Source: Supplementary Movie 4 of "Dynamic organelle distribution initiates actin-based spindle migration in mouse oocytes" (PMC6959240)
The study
The authors use mouse oocytes in meiosis I to ask how the actin nucleator formin-2 (FMN2) acts on the meiotic spindle, and which parts of the FMN2 protein matter. They inject mRNA for FMN2 fragments or deletion versions and film living oocytes.

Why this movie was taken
It belongs to a set in which oocytes from Fmn2 −/− mice, which lack FMN2, are injected with mRNA for a form of FMN2. From the text order, this one is most likely full-length FMN2 or a version lacking an N-terminal segment (FMN2 ∆CLD); the file does not say which. One oocyte is shown in a single panel: transmitted light in grey, chromosomes in magenta, used to follow spindle/chromosome position. The spindle itself is not labelled. The printed clock runs from 00:00 to 03:00, read as hours:minutes, over 91 frames (about 2 min apart). Imaging was by confocal microscope at several z-planes. No scale bar is visible.

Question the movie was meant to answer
Does the position of the chromosomes within the oocyte change over time when this form of FMN2 is supplied, and if so, when, how far and in which direction?

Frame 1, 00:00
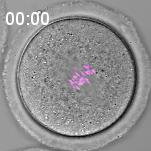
This is a mouse oocyte in meiosis I, a large cell inside its glycoprotein coat, the zona pellucida, that must divide very unequally: it keeps nearly all its cytoplasm and discards half of its homologous chromosomes into a small polar body. Because the spindle assembles near the cell centre, it first has to travel to the cortex. In mouse oocytes this journey depends on actin rather than astral microtubules. FMN2 nucleates filaments in the cytoplasm and around the spindle, and the resulting network is thought to push or pull the spindle outward. Fmn2 −/− oocytes typically leave the spindle central, so movement after mRNA injection would suggest that the supplied form restores this function.

The oocyte is now before migration. The nucleus has already broken down, no polar body is visible, and the chromosomes lie close to the cell centre, well short of the cortex on every side. They form a loose, uneven band with a cluster partly apart from the rest, so alignment is probably still incomplete, as in prometaphase. Smooth, granule-poor cytoplasm flanks the band on its two broad sides, probably where the unlabelled spindle excludes organelles. If so, the spindle axis runs across the band, and its two ends predict the likeliest directions of travel.

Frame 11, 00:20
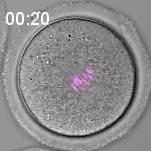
The spindle has not yet begun a clear journey to the cortex; over these 20 minutes the visible activity is chromosome movement within it. The chromosomes stay near the oocyte centre, and the small displacement of the group is no larger than its frame-to-frame wobble. Individual chromosomes repeatedly leave and rejoin the band, and several now lie spread into the granule-poor cytoplasm on one broad side. Bivalents probably still shift as kinetochore attachments to microtubules are made and corrected, a process that is slow in mouse meiosis I. The spread-out group does not form a matching second set, so this looks more like incomplete alignment than anaphase, although changing focus could exaggerate it.

Many chromosomes appear as streaks running across the band, as expected for bivalents stretched between opposite poles, which strengthens the inferred spindle axis. The lack of travel so far does not show that the supplied FMN2 is inactive, since the force-generating actin network may still be building.

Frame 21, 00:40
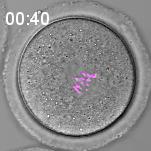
The spindle still has not set off, although the midpoint of its chromosomes has edged outward by nearly 2% of the cell diameter, a little more than its frame-to-frame wobble. The chromosomes nearest the far side draw in while those nearest the approaching cortex hold their distance, so the shift looks more like bivalents gathering within a stationary spindle than travel. Granule-poor cytoplasm still flanks the band on both broad sides and has not moved with it.

Chromosome alignment remains unsettled. Around 00:36 the chromosomes look like a slimmer, slanting band, but by 00:40 several again lie scattered to one side. Bivalents are probably still being pulled back and forth while attachments are corrected, although changing focus could also bring chromosomes in and out of view. No two matching sets separate, so anaphase has not begun.

Granules in the surrounding cytoplasm keep changing position while the spindle region stays put. They may be stirred by actin and vesicle motors, but without an actin label this cannot be credited to the supplied FMN2. Any outward force is still too weak or too balanced to carry the spindle visibly.

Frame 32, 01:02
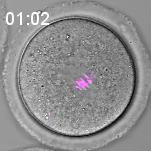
The spindle is still not clearly travelling, but its chromosomes have gathered into a more orderly group. The long, scattered band persists at 00:44. By 00:48 most chromosomes form a dense cluster with a few apart, and from about 00:54 through 01:02 they stay in a shorter, tighter plate, little more than half the earlier length. Persistence makes this more convincing than the earlier brief narrowing. Kinetochore pulling and chromosome-arm forces are probably bringing bivalents to the spindle midzone, moving the oocyte from prometaphase toward metaphase I. Tilting of the plate or a focus change could also shorten it in view.

Parallel streaks across the plate suggest bivalents under tension along a shared axis, and no two sets separate. Smooth cytoplasm now looks more extensive on the side facing the cell centre than on the cortical side, perhaps because the spindle is lengthening or tilted. The plate's midpoint lies about 2% of the cell diameter farther out than at 00:40, but mostly because its trailing bivalents have drawn in; the leading ones and the smooth region keep their places. Gathering therefore explains the shift better than migration, and the test of this FMN2 form remains open.

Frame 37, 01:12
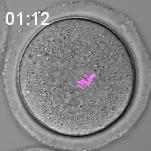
The spindle is still holding its place, while its chromosomes keep the alignment they reached earlier. The plate's centre stays about a sixth of the way from cell centre to cortex, with no steady drift. Chromosomes at one end of the plate, faint at 01:02, become clear at 01:04 and remain part of a continuous slanting band through 01:12. Their quick return suggests that tilt or focus accounted for part of the plate shortening noted earlier, although those bivalents may also have moved into line.

Bivalents still form parallel streaks across the plate, consistent with balanced pulling from opposite poles, and no two sets separate, so the oocyte is probably in late prometaphase or metaphase I. The plate keeps its slant, so the inferred spindle axis has not turned. Smooth cytoplasm remains as distinct on the centre-facing side as at 01:02 and has not shifted, as expected if the unlabelled spindle still occupies it. A stable axis could support directed travel, but this FMN2 form has not yet produced any that can be seen.

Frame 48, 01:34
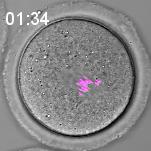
The spindle is losing the tidy alignment it had reached, and a slow outward movement may be starting. Through 01:20 the chromosomes still form one slanting band. By 01:24 its end nearest the cortex is drawn out. From 01:26 a small cluster, probably one or a few bivalents, projects from that end, and by 01:32 a clear gap separates it from the rest. Its offset runs about as much along the plate as along the inferred spindle axis, so it could be the plate's tilted end, or bivalents displaced by unbalanced kinetochore attachments. The groups are very unequal, so this is not anaphase, and late prometaphase fits best.

The whole set's midpoint moves about 2–3% of the cell diameter farther from the centre, to a fifth of the way to the cortex. The leading chromosomes now advance most, where earlier only the trailing ones drew in. Smooth cytoplasm persists on the centre-facing side and has scarcely moved yet, while the inferred axis points broadly along the shift. FMN2-dependent actin could be starting to push, but the departing cluster accounts for part of the displacement, so migration is not yet established.

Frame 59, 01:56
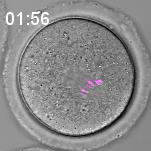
The spindle is now probably moving outward, though its chromosomes remain imperfectly aligned. The whole set's midpoint advances by about 3% of the cell diameter in 22 minutes, the fastest shift so far. Trailing as well as central chromosomes take part, and the main group alone gains 2–3%. The smooth cytoplasm, which had kept its place until now, starts to shift the same way by a few percent of the diameter. Since that region probably marks the unlabelled spindle, internal rearrangement alone explains the movement less well than travel of the whole structure.

The small cluster on the cortex-facing side keeps almost the same place, roughly two-fifths of the way from centre to cortex, so the main group is catching up with it. The gap nearly closes at 01:42, is clear at 01:48 and 01:52, then narrows again. These bivalents may be rejoining the plate while the spindle carries the rest outward. Fewer chromosomes appear at 01:56, but similar dips at 01:38 and 01:44 reversed, so focus or tilt is the likely reason and could exaggerate the shift. Outward pushing by FMN2-dependent actin is a plausible cause, but no actin signal reports it.

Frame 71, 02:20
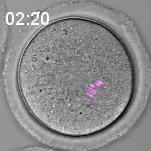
The spindle keeps edging outward, and its chromosomes gather closer to the outlying bivalents on the cortex-facing side. The outlying cluster has barely moved, even where it merges with the main band around 02:00. The end of the band nearest the cell centre wavers until 02:08, then draws in. By 02:20 most chromosomes form a short, steeper plate, and the midpoint of the set lies about a third of the way to the cortex, some 3% of the cell diameter farther out than at 01:56.

The midpoint falls back around 02:14 and recovers by 02:20, so tilt or changing focus shapes the detail. Lagging bivalents may also be congressing while the spindle pivots. However, the smooth cytoplasm has advanced in the same direction by a similar amount, and granules fill the space behind it, which favours travel of the whole spindle over rearrangement alone. The parallel streaks still suggest bivalents under tension, now with their inferred axis pointing toward the nearest cortex. FMN2-dependent actin could push along that axis, though nothing here reports the force. No matching sets separate, so anaphase has not begun.

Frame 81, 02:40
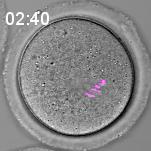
The bivalents have reassembled into one band while the whole spindle continues its slow outward travel. The outlying cluster meets the main group at 02:26, and from 02:30 through 02:40 the chromosomes form a nearly continuous, slanting row. The inner end swings back toward the earlier slant, so the short, steep plate at 02:20 was a passing tilt, focus change or rearrangement. The former outliers now sit at the end of this row, so much of their earlier separation lay along the plate.

The row's midpoint is about 2% of the cell diameter farther out than at 02:20, and it now lies close to two-fifths of the way to the cortex, where only the outliers sat at 01:56. The former outliers have advanced too, unevenly, to nearly halfway, so leading and trailing bivalents now move outward together. FMN2-dependent actin may be pushing gently, though late congression could explain part of the shift. Parallel streaks still point broadly toward the nearest cortex, with smooth cytoplasm on the centre-facing side, probably the trailing half-spindle. No two matching sets separate, so anaphase has not begun.

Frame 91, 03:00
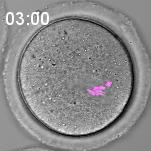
The spindle continues its slow outward travel, and the movie ends with it short of the cortex. The midpoint of the whole chromosome set gains nearly 3% of the cell diameter, and the main group about 2%. The bivalents at its outer end advance about twice as far, mostly between 02:42 and 02:56, to nearly three-fifths of the way to the cortex. A gap opens behind them at 02:54 and then narrows, so the continuous row at 02:40 did not mean that alignment had settled. Granule-rich cytoplasm closes in behind the chromosomes, as expected if the spindle is vacating the cell centre.

By 02:56 the other bivalents form a compact cluster, perhaps through congression or spindle tilt. Their streaks still point broadly toward the nearest cortex. The two groups are very unequal and no polar body forms, so anaphase has not begun.

Over three hours the chromosomes have shifted by about 20% of the cell diameter toward one side, ending a little over two-fifths of the way out. Three companion three-hour films show shifts of similar size and a fourth shows almost none, so this oocyte behaves like the moving ones. That fits FMN2-driven migration, but those films do not state genotype or construct here, so rescue cannot be judged.

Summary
To discard a small polar body, a mouse oocyte must move its central meiosis I spindle to the cortex. Other work shows this relies on actin: without FMN2 the cytoplasmic actin network is absent and spindle positioning fails [PMC3128265]. The network is thought to push the spindle at first and then pull its leading pole [PMC8077531]. Here the chromosomes report spindle position.

At the start the nucleus has broken down and the chromosomes lie within a tenth of the way from centre to cortex. Their midpoint is about an eighth of the way out at 00:40, a sixth at 01:12, a fifth at 01:34, a third at 02:20 and a little over two-fifths at 03:00. This shift has two parts. In the first hour trailing bivalents draw in while the leading ones and the smooth cytoplasm around the spindle stay put, so the change is mostly gathering. After a pause from about 00:56 to 01:20, leading and trailing chromosomes both advance, and the smooth region follows from about 01:35. That is probably true spindle travel.

Meanwhile bivalents repeatedly gathered and scattered, with some projecting from 01:26. Neither anaphase nor a polar body appeared, so the spindle was probably still aligning its chromosomes.

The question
Yes, the chromosomes change position. They move toward one side of the oocyte by about 20% of the cell diameter in three hours, broadly along the spindle axis inferred at the start. About two-thirds of this comes after 01:20, at roughly 8% of the diameter per hour. The smooth region shifts the same way by about 8% of the diameter, which a focus change in the chromosomes alone would not produce. The spindle remains short of the cortex.

In companion films of the same length, three oocytes move their chromosomes by 17–19% of the diameter, and one by less than 2%. This oocyte therefore resembles the movers, as expected if the supplied FMN2 supports migration. Crediting it with rescue needs the identity of the construct and of those films, several oocytes, and uninjected Fmn2 −/− controls.

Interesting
1. A few bivalents project from the cortex-facing end of the main group from 01:26, hold their place while the rest catch up, and still lie partly apart at 03:00. Their offset is at least as much along the plate as along the spindle axis. They may be the end of a tilted plate, or have unbalanced attachments. I am fairly sure of the separation, less of the cause. Labelled kinetochores and microtubules in full z-stacks would decide.

2. The bivalent streaks initially slant toward the side the chromosomes later approach, and the streaks lie at a different angle by 03:00. The initial axis may set the direction, with the spindle pivoting as it travels. Confidence is moderate for the match and low for pivoting. Tracking both poles in 3D across many oocytes would test it.

3. Smooth, granule-poor cytoplasm stays in place for the first 75 minutes or so, then shifts with the chromosomes, though less far, while granules fill the space behind. This suggests that the whole spindle moves and organelles are displaced around it. Confidence is moderate, because the spindle is unlabelled. Imaging tubulin, mitochondria and actin together, with and without acute actin disruption, could show whether organelles are displaced passively or help transmit force.

